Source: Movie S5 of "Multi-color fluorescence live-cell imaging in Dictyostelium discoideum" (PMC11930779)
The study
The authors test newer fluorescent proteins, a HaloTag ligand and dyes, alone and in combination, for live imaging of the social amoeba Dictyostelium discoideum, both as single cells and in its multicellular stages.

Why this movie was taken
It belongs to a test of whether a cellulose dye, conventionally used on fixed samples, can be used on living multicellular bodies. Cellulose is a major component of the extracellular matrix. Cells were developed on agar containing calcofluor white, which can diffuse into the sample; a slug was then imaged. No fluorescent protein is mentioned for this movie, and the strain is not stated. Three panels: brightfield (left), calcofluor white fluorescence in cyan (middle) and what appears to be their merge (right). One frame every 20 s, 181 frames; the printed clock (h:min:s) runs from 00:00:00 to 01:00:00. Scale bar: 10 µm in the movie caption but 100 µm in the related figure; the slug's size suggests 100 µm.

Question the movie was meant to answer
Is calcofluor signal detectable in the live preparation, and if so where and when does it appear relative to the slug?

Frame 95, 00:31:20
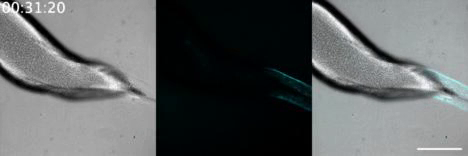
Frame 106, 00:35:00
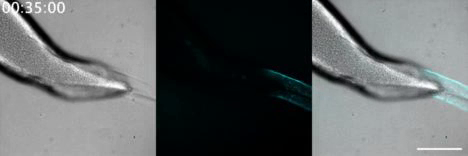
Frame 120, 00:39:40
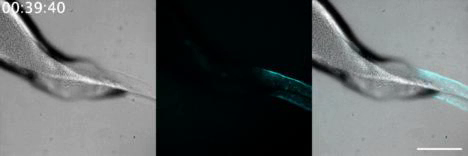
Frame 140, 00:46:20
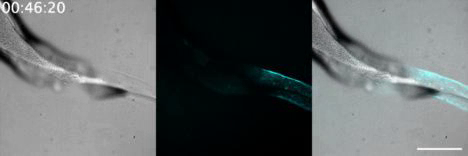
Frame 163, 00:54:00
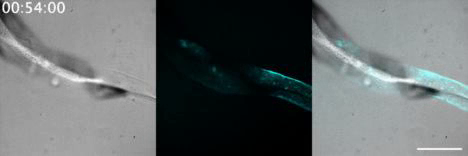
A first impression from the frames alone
Lifted sheath stays calcofluor-dark for minutes, then labels in separate patches instead of as an advancing front. Seen: pale pockets open along the lower flank from about frame 95 and along the upper flank later, while the forward limits of strong calcofluor signal barely move. Lower-pocket haze appears only around frame 130, as the rim deflates. The upper patch brightens from about frame 144, well ahead of the old sheath, and raised segments between them stay largely dark. Established: calcofluor binds cellulose and brightens when bound, and the slug sheath contains cellulose. Inference: neither cell departure nor time alone makes the sheath detectable. Collapse, layering or contact with dye-bearing agar may gate the signal. If so, calcofluor supplied through agar reports sheath-agar contact as well as cellulose content, which matters for its use as a live stain.

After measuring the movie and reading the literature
Slug sheath shows dye only once flattened
In one slime-mould slug, part of the abandoned cellulose sleeve stayed dark to a cellulose dye for minutes and became visible at about the time its raised outline flattened, but the movie cannot show whether dye had not yet bound or the raised sleeve was simply hidden or out of focus.

A Dictyostelium slug crawls inside a cellulose-containing sleeve and leaves it behind. Here the agar carried calcofluor, and the question is why parts of the abandoned sleeve stay dark after the cells go. The cause cannot be settled: no z-stack, second sheath marker or dye from above exists, and this is one slug in one movie.

The delay itself is real. The lower pocket was free of cells and fairly transparent by frame 112, yet read 3.5 grey levels; it reached 14 at frame 140 and levelled near 21. The agar did not drift, a speck stayed in focus and nothing saturated. Brightening went with flattening: it followed loss of the raised rim by 0-9 frames in 9 of 11 column groups and came first in 2. The exact lag depends on how rim loss is defined, so I claim none. The 2 segments that stayed raised ended at 5-6, against 23 for flattened sheath. The rule has exceptions: some dark raised pixels read 10-23, and the dim teardrop is still above nearby agar. So cell departure alone does not make this sheath visible, as the first reader said.

Two parts of the description need correcting. The upper patch does not first label at frame 144: a faint feature of matching shape sits there, under the slug, from about frame 45 (0 of 221 shifted windows match as well), dims as the slug's dark edge crosses, then brightens. The authors' Fig. 11A shows that faint stripe. And on the lower side half-rise moves forward in order, frame 118 to 139, through the dim gap; only the final brightness is patchy.

What gates the signal is inferred. The sample hung upside down in paraffin and was imaged on a spinning-disk confocal. Raised sheath looks blurred while agar specks are sharp, so a section near the agar should miss it, and early on the pocket was darker than neighbouring agar. Against geometry alone, the upper patch tripled after brightfield almost stabilised and 2 labelled particles crossed dim regions. Against contact gating, Fig. 11C shows calcofluor along a stalk away from its base.

I put viewing geometry at about 60% and contact-gated binding at 18%. The paper shows the images without comment, and I found no other report, in a search that covers older sheath work poorly. The modest lesson: in this movie a dark stretch should not be read as sheath without cellulose.

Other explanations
1. Contact-gated labelling (first reader): sheath lacks dye until it touches dyed agar. About 18% as main cause. For: brightening with flattening, late growth of the upper patch, dim raised segments. Against: Fig. 11C shows calcofluor along a stalk well away from its base (and the text says dye diffuses into the sample), so contact is not generally needed; the upper feature was labelled before the cells left; the lag depends on the threshold. Height and bound dye unmeasured.
2. Pure unmasking of labelled sheath stuck to agar under the slug, about 12%; likely part of the upper patch. For: pre-existing pattern, dimming under the rim. Against: the lower pocket is clear of cells with BF 143 at f112 yet reads 3.5.
3. Collapse stacks or folds the sheath, raising brightness without new dye. About 10% as main cause. For: rise during flattening. Against: the lower patch is a flat broad haze; folds not resolved.
4. Drift, bleaching, saturation, display scaling: rejected as main cause.

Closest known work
Nearest: PMC11930779 (opened): same recording and images of the pocket and patches; what is left as new is only the timing against flattening and the pre-existing upper feature. PMC3899956 (opened, passages): cellulose-containing sheath made continuously from the tip; nothing on live dye timing. PMC6345914 (opened, passages): same inverted-agar, spacer and paraffin preparation, used 'to avoid light scattering'; no cellulose dye in the passages. PMC4627915 (opened, passages): cells left in the slime trail; no calcofluor. PMC12088058 (opened, only references returned): nothing relevant. PMC3942175 (abstract opening only): the plant cellulose dye PFS; no contact gating mentioned. Ten title/abstract searches found no report of agar-supplied calcofluor marking sheath-agar contact; older sheath papers are poorly covered, so the absence is weak evidence.

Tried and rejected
A fixed 4-5 min lag after deflation (from one threshold): dropped, since it runs from -8 to 27 frames across three thresholds. Backward punctum tracker lost its target; replaced by a kymograph. A threshold contour for the upper front saturated at the image edge and an earlier version crashed; neither used. Apparent -13 px drift at f40 came from the slug in the window; the speck shows none. Pixels bright at f70 fall from 39 to 8 by f110 because the sheath edge moved (inference), so they are not read as dye kinetics. BF-fluorescence correlation over the vacated zone is only 0.41-0.44 and confounded by the bright cell ribbon.

